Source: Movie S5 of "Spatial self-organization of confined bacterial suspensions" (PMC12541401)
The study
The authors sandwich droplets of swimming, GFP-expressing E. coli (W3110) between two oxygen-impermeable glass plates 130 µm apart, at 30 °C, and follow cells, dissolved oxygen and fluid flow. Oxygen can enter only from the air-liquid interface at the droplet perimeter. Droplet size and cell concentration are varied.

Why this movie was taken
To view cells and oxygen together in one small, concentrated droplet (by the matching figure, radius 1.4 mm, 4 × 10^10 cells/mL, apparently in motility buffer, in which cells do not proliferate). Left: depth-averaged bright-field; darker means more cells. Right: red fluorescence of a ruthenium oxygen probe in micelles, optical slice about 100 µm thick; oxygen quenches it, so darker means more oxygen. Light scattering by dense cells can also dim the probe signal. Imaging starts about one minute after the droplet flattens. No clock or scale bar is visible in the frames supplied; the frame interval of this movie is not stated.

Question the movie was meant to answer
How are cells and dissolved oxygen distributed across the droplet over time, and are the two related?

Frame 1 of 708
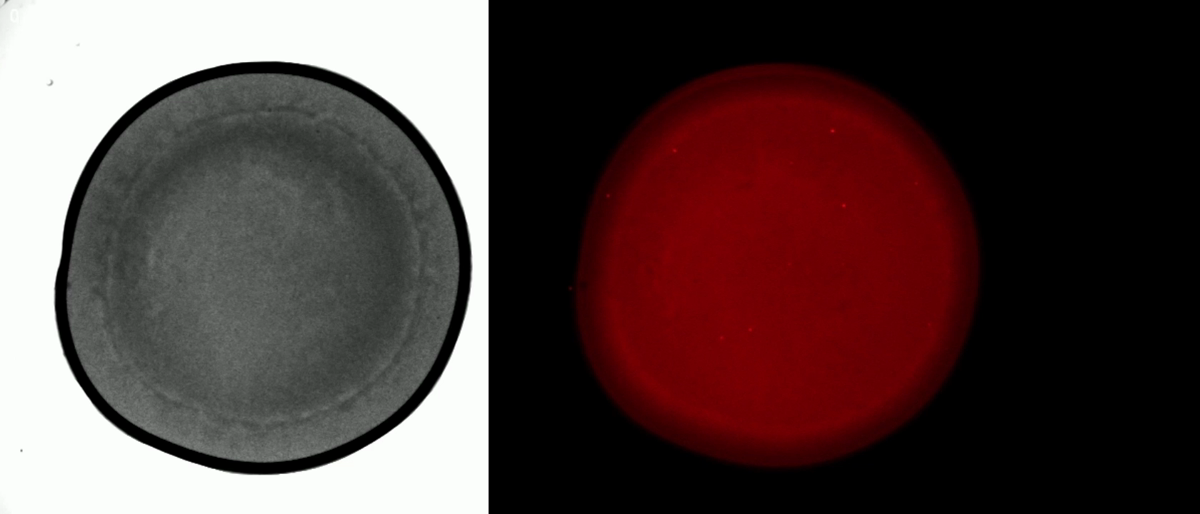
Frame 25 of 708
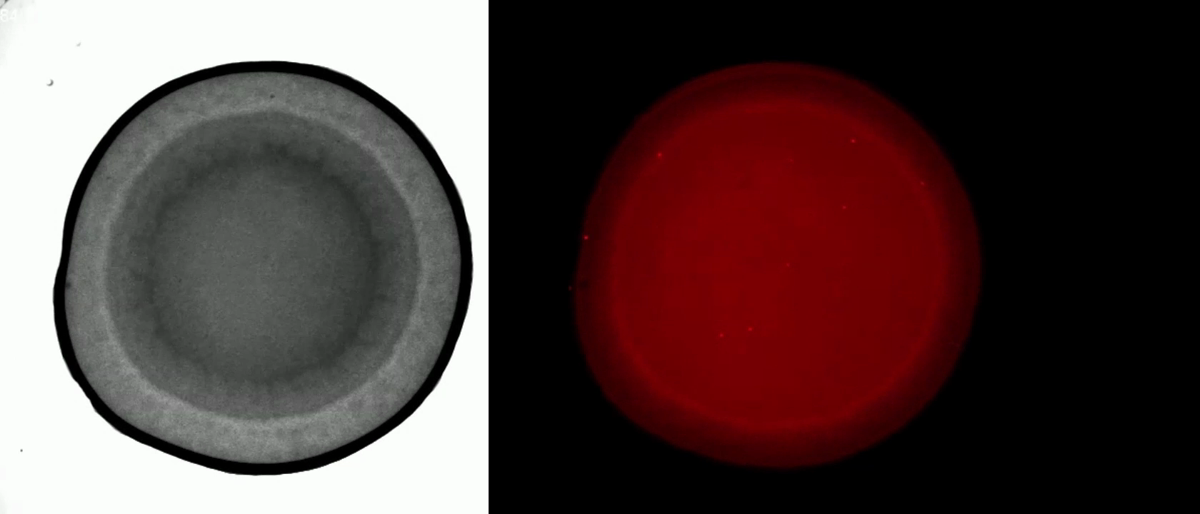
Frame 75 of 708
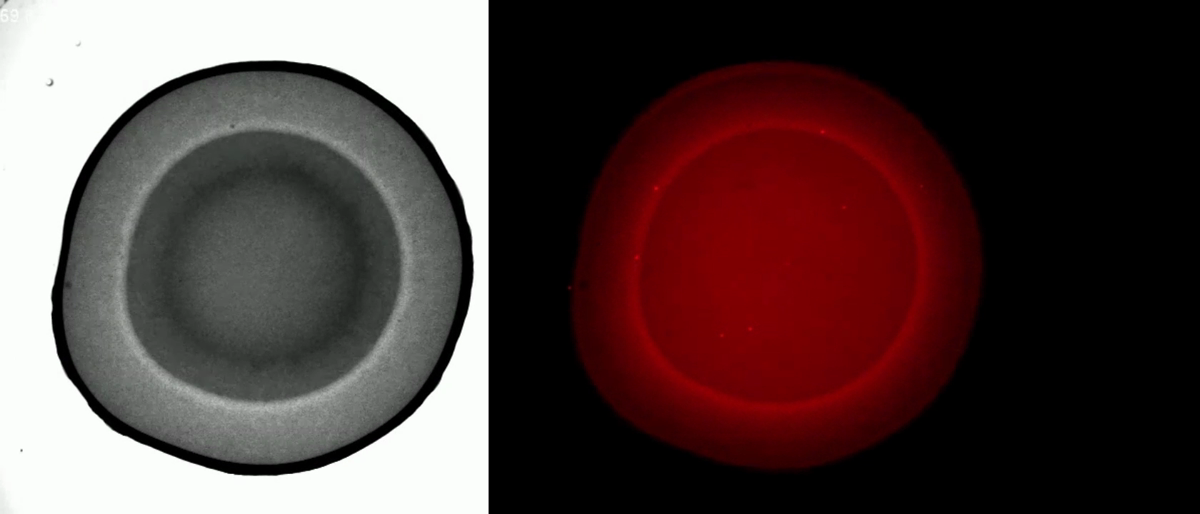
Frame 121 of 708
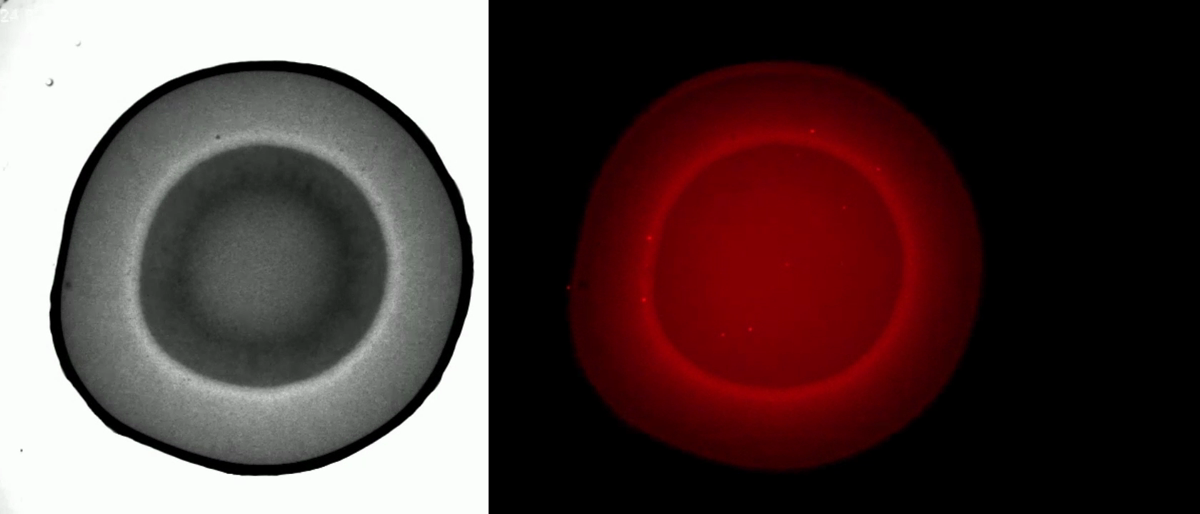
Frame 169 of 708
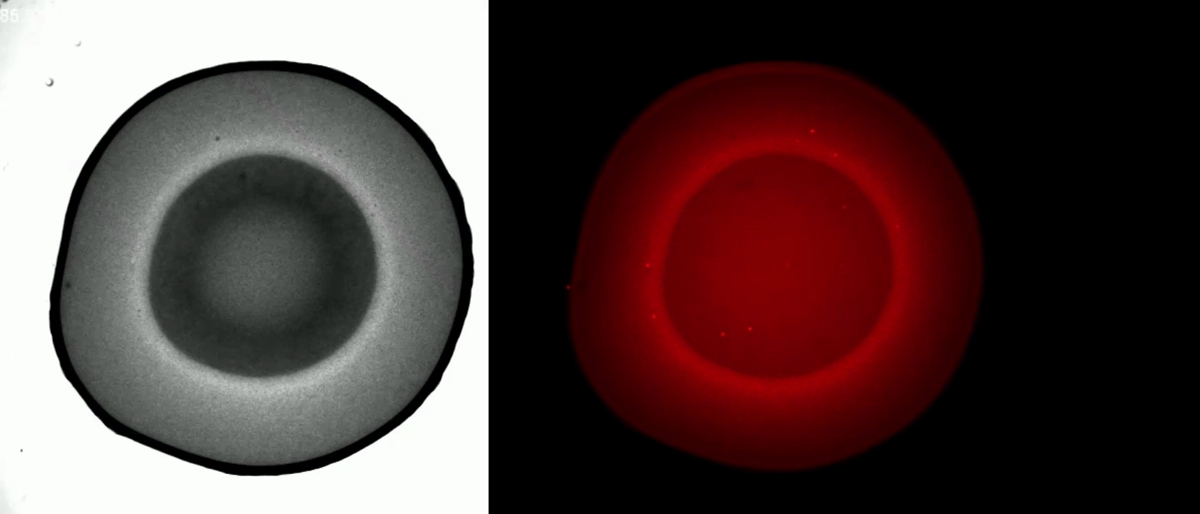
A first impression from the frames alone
The same droplet shows two oxygen and cell states at similar cell density, so something besides cell number has changed. Frames: at the start a fairly even suspension has a narrow oxygenated rim (200–300 µm), a flat probe-bright interior and soon a sharp core. At the end an again nearly even suspension has a probe gradient spanning the whole radius and forms no core. Established: oxygen penetration depth depends on supply, transport and total consumption, and cells reportedly do not proliferate in motility buffer. Inference: if cell number is unchanged, then respiration per cell fell (starvation or substrate loss), swimming raised effective oxygen transport, the cells adapted to low oxygen, or the system is bistable and the early core was a product of its history. A slow fall in respiration would by itself shrink an anoxic zone. The notes, which favour erosion or revival by trace oxygen, do not test this. The modest final tilt in density toward the perimeter seems too small to account for it.

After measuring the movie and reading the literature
One droplet's oxygen use seems to fall
In the one droplet where oxygen was filmed, oxygen spread through a nearly unchanged crowd of bacteria in a way best explained by each cell using less oxygen over time, but uptake was never measured directly and a larger droplet does not fit a general slow-down.

The needed direct tests are missing: nobody measured uptake per cell here, the droplet was not remixed, and only one droplet was filmed with oxygen. One test I could run went against a general version of the idea. The claim is therefore limited to this droplet.

The observation is real. Centre bright-field is 88 at the start and 87 at the end, and mean attenuation agrees within about 3%. The probe begins with a narrow rim and a nearly flat interior, and ends as a gradient across the whole radius with no core. The red panel's mean is constant to 0.2%, which suggests normalised display, so I used within-frame ratios. After the core has gone, the centre/rim ratio still falls from 2.31 to 1.78, in 8 of 8 sectors, while cells barely move. That is slower than oxygen diffusion, so a rate seems to drift.

Fits of uptake against transport fall from frame 235 to 707 in 10 of 10 fully printed settings: 4.5-6.7 fold with simple quenching, 9-14 fold with the paper's calibration. Before frame 235 there is no consistent fall, and one calibration choice even gives a rise.

I ran the authors' equations. With constant uptake, 0 of 4 aerotaxis strengths produced a uniform, oxygenated end; the authors' simulations also end in a rim of cells. With uptake declining over 45 minutes, 3 of 3 strengths did, including full aerotaxis. But core timing is not matched: that decline removes the core at 28-45 minutes, whereas the film takes about 73, and constant uptake with full aerotaxis comes closer.

The large droplet is the main counter-evidence. Its annulus is stable at 2 of 2 positions, as constant uptake predicts. A 45-minute decline removes its core by 180 minutes, and a decline to a 10% floor shrinks it markedly. No universal clock is supported.

The paper plots these profiles (Fig. 2A, 2D), credits aerotaxis and influx, and models no other physiological change. Steady swimming speed (Fig. S1) does not measure respiration, and the dye controls make fading unlikely.

I give 0.58 that falling uptake relative to transport was a major cause of this droplet's end state, and 0.4 that substrate run-down was the reason, which is untested. Falling respiration in starved cells is familiar; its role in losing an anoxic core was not found in seven searches.

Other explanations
1. Aerotaxis-driven influx at constant uptake (paper). For: core lifetime in the simulation is about right; large droplet fits; some rim enrichment. Against: wrong final cell and oxygen distributions, 0 of 4 settings. As sole cause about 0.17; as contributor likely.
2. Higher effective oxygen transport from swimming. For: the fit measures only uptake/transport. Against: needs several-fold while annulus cells already swim; SI puts Pe at about 0.2; Fig. S7b, up to twofold diffusion, still ends in a rim. About 0.06.
3. History, bistability or oxygen debt of core cells at constant uptake. For: early core; might slow erosion; some late flattening could be a debt being paid. Against: uniform oxygenated end not allowed at R~=2.7. If the true R~ were below 2 (parameters are uncertain about twofold), this would revive. About 0.1.
4. Probe, scattering or display artefact. For: normalised display, uncertain quench ratio, disagreement on absolute values. Against: fall in 10 of 10 fully printed settings; Figs. S5, S6 show a stable dye over 120 and 90 min. About 0.09.
5. Cell loss. Against: attenuation within about 3%; paper says under 1%. Very unlikely.

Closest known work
PMC12541401 (source, opened; nearest): same droplet, explained by aerotaxis and constant uptake. Left as new: reading its final uniform, oxygenated state as evidence for falling uptake per cell in this droplet.
PMC13639054 (opened, keyword passages only): carbon-starved E. coli; search summary says growth stops at once, cells survive over 30 h and expression is remodelled in hours. The passages gave only references on oxygen or maintenance. Differs: no droplet, no uptake.
Not opened: PMC8440630 (proton motive force in starved E. coli), PMC3090418 (endogenous respiration in starved Pelagibacter). PMC7170487 (glycogen as short-term reserve) could not be opened.
That endogenous respiration falls in starved bacteria is textbook knowledge recalled, not checked. Eight searches (35-37 are the seven whose results bear on this) found no paper applying it to an anoxic core; seven searches were run in all.

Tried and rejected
Raw brightness as oxygen, and rim brightening as falling rim oxygen: rejected because the panel mean is normalised. Automatic core edge: failed, 207 px in every frame. Early-frame fits: unreliable. S4 as replicate: same droplet. Gain-free post-core fits: degenerate with centre oxygen, so gain was also fixed at 55 and 62. Universal decline: tested on the large droplet and rejected in the two forms tried. Weak aerotaxis as a necessary assumption: dropped, since declining uptake gives a uniform end at full aerotaxis too. The k0x4, tau 25 run was truncated and is not used.

